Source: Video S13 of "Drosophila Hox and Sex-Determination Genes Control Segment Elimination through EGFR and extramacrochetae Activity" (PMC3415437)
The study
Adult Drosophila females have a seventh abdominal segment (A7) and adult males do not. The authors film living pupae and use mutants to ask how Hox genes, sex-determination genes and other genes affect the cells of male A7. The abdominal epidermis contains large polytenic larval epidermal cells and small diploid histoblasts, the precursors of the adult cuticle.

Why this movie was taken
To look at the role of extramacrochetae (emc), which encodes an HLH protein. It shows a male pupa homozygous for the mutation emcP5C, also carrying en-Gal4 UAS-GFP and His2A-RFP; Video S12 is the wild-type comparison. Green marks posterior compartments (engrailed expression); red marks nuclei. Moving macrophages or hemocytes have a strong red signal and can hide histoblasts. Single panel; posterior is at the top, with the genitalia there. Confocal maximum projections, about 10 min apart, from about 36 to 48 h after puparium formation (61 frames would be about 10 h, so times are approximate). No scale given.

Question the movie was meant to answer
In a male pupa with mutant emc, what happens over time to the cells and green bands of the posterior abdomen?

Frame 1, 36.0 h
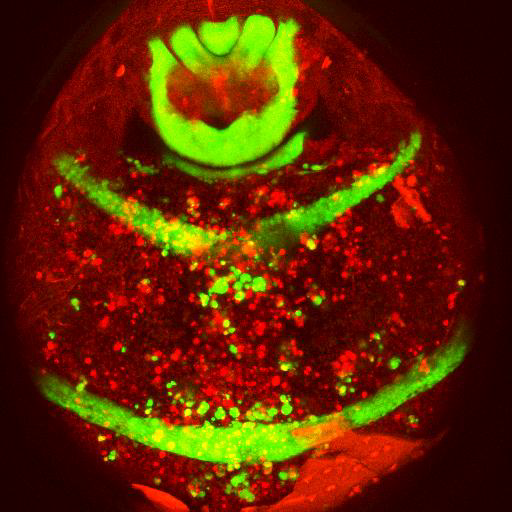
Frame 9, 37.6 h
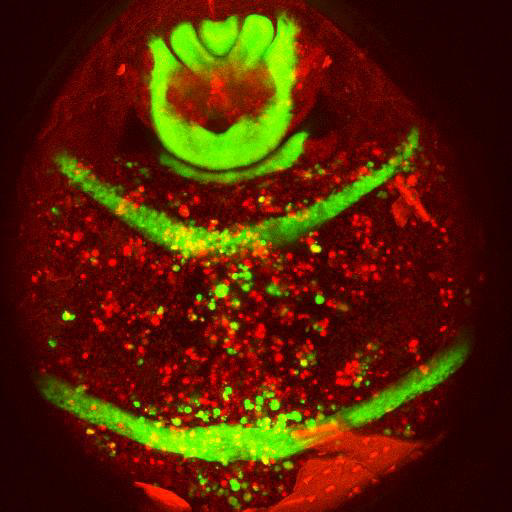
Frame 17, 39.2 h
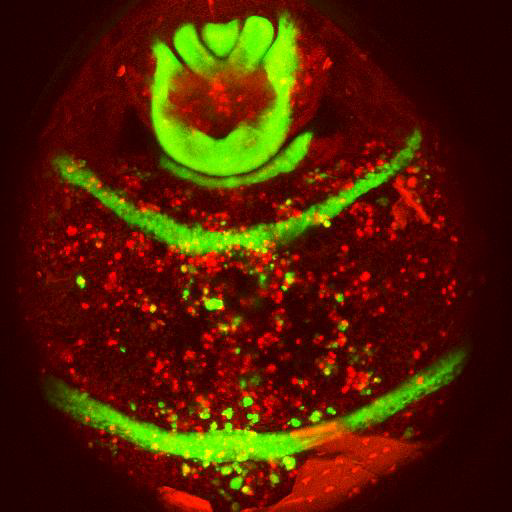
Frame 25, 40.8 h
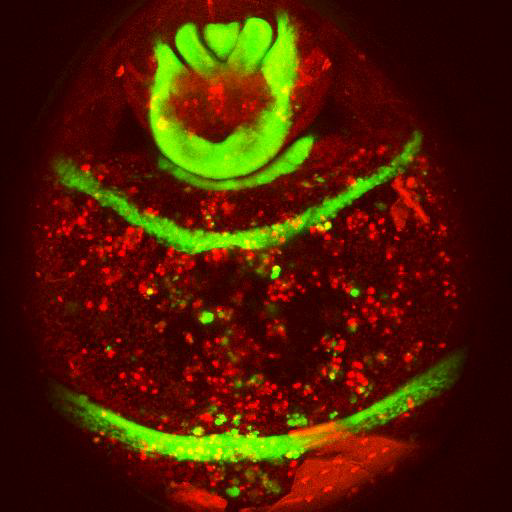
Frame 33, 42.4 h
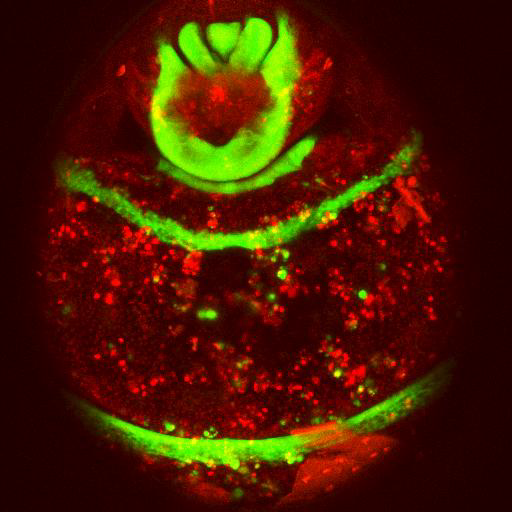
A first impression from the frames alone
A7 shortens slowly and perhaps in steps, and still separates A6p from the genitalia at the end. Seen: A6p stays nearly fixed while the genital arc advances. Notes 1 to 8 record losses early, almost none around 39.2 to 40.8 h, some to 44 h, little to 45.6 h, a drop by 47.2 h, then another pause. About half the midline length remains. In the wild-type comparison the midline closes by about 46 h. Inference: without emc, A7 removal is slowed or incomplete. The pauses could mean episodic extrusion or episodic pulling by the genitalia rather than a uniformly slow process.

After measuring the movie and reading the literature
Unremoved A7 narrows without proven steps in mutant
In the one filmed emc mutant male, the tissue strip between abdomen and genitalia that should disappear loses only about 40 percent of its length and no repeated stop-and-go steps could be shown, whereas in two of two wild-type males examined the gap closes or nearly closes.

Adult Drosophila males lack A7; during pupal life it is removed until the posterior band of A6 meets the genitalia. The observation was that, without normal emc, A7 shortens slowly, perhaps in steps, and is still there at the end. Limits first: there is one mutant movie, no siblings, no later frames, and hemocytes hide the small nuclei, so neither cell type nor cause can be tested here.

The strip is seen to persist in that one male. Its midline length falls from 52 to 31.5 px, leaving 61% (55-67% by a second method). In wild type the gap closes or nearly closes in two of two movies: S12 falls to 7 px or less, and in S3 the two green borders merge. Over the same frames the mutant gap shortens at 0.32 px per frame and S12 at 0.61, with similar genital width. These intervals describe two animals, not two populations.

Repeated steps are not shown. Deviations in the named epochs are at most 1.3 px with 0.87 px scatter, and the gap's wobble is no more than autocorrelated noise gives (p 0.18-0.39). Planted full stop-go motion would be found in 75-100% of runs, but half-strength modulation in only 15-62%, so weak pauses remain possible. Against me, one edge definition flattens at frames 17-25 in four columns, and the genital ring wobbles slightly (p 0.035), although wild type does too (0.049).

The ring also slows near frame 20. I considered a normal larval-cell phase followed by a failed histoblast phase. Measured against A6p, however, the bend is not significant (p 0.29), and the crescent fits a smooth curve better. Tilt or drift is as likely, so I give this reading 0.1.

The source paper already states the main point: in emcP5C males histoblast extrusion is largely prevented while larval-cell invagination is not greatly disturbed. It shows this movie's stills and small adult A7 segments, which favour incomplete removal over simple delay. Figures 2 and S2 show normal closure and A7 retained after myosin inhibition. No kinetics are plotted in what I opened. Other papers opened concern Hox control of A7 through abd-A and wg and 180-second pulses in larval cells, not this. What is added is a measurement in one mutant pupa; the result itself is published, and the mechanism of the partial narrowing is untested.

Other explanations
1) Episodic extrusion or episodic genital pulling. For: threshold-edge flattening f17-25, emc ring wobble p 0.035, and half-strength pauses would often be missed. Against: gap p 0.18-0.39 versus AR(1), similar WT wobble, strong stop-go would be detected. Likelihood 0.12.
2) Slow but eventually complete closure. For: still narrowing at f61, no siblings, no later film. Against: adults of this genotype keep a small A7. 0.1.
3) Tilt, focus, drift or foreshortening. For: edges dim, A5p moves by several px. Against: 20 px loss between two landmarks in one field. 0.1 as cause of the main effect; 0.5 as cause of the ring's bend.
4) The strip is A8 or genital tissue. For: en-GFP shows only borders. Against: paper labels. 0.05.
5) Two-phase advance (novel case): 0.1. Rivals are not all mutually exclusive.

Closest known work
PMC3415437 (opened; source): same movie and same conclusion. Left as new: only the numbers (61% left, about half the S12 slope) and the absence of proven steps.
PMC4207640 (opened, passages): high Abd-B suppresses abd-A and wg in male A7 to eliminate it; cites the source paper; the passages returned give no emc result or live closure kinetics.
PMC7132776 (opened, passages): larval-cell pulsed contractions of about 180 s, faster than the 10-min frames; not segment-scale steps.
PMC3314956: abstract only. Wang et al. 2011 (PMC3131337) seen only as a citation, not opened. The source paper came first in 4 of 6 searches (not 17, 18), with no second paper on emc and male A7 among the hits.

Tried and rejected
A check five-column tracking jumped by 10-20 px and was discarded with its p value. White-noise p=0.002 and the a check power figures (67-100%) used a white-noise threshold and are replaced by a check. Fixed-peak A6p tracking in WT jumped to hemocytes. Bright-red area in A7 and contrast-raised red (saturated) could not count histoblasts. Phase correlation was only a rough drift check. Corrected from the first draft: the two-phase reading lowered from 0.25 to 0.1; the claim that A6p is static in both genotypes withdrawn because S3 contradicts it; the search tally corrected to 4 of 6.

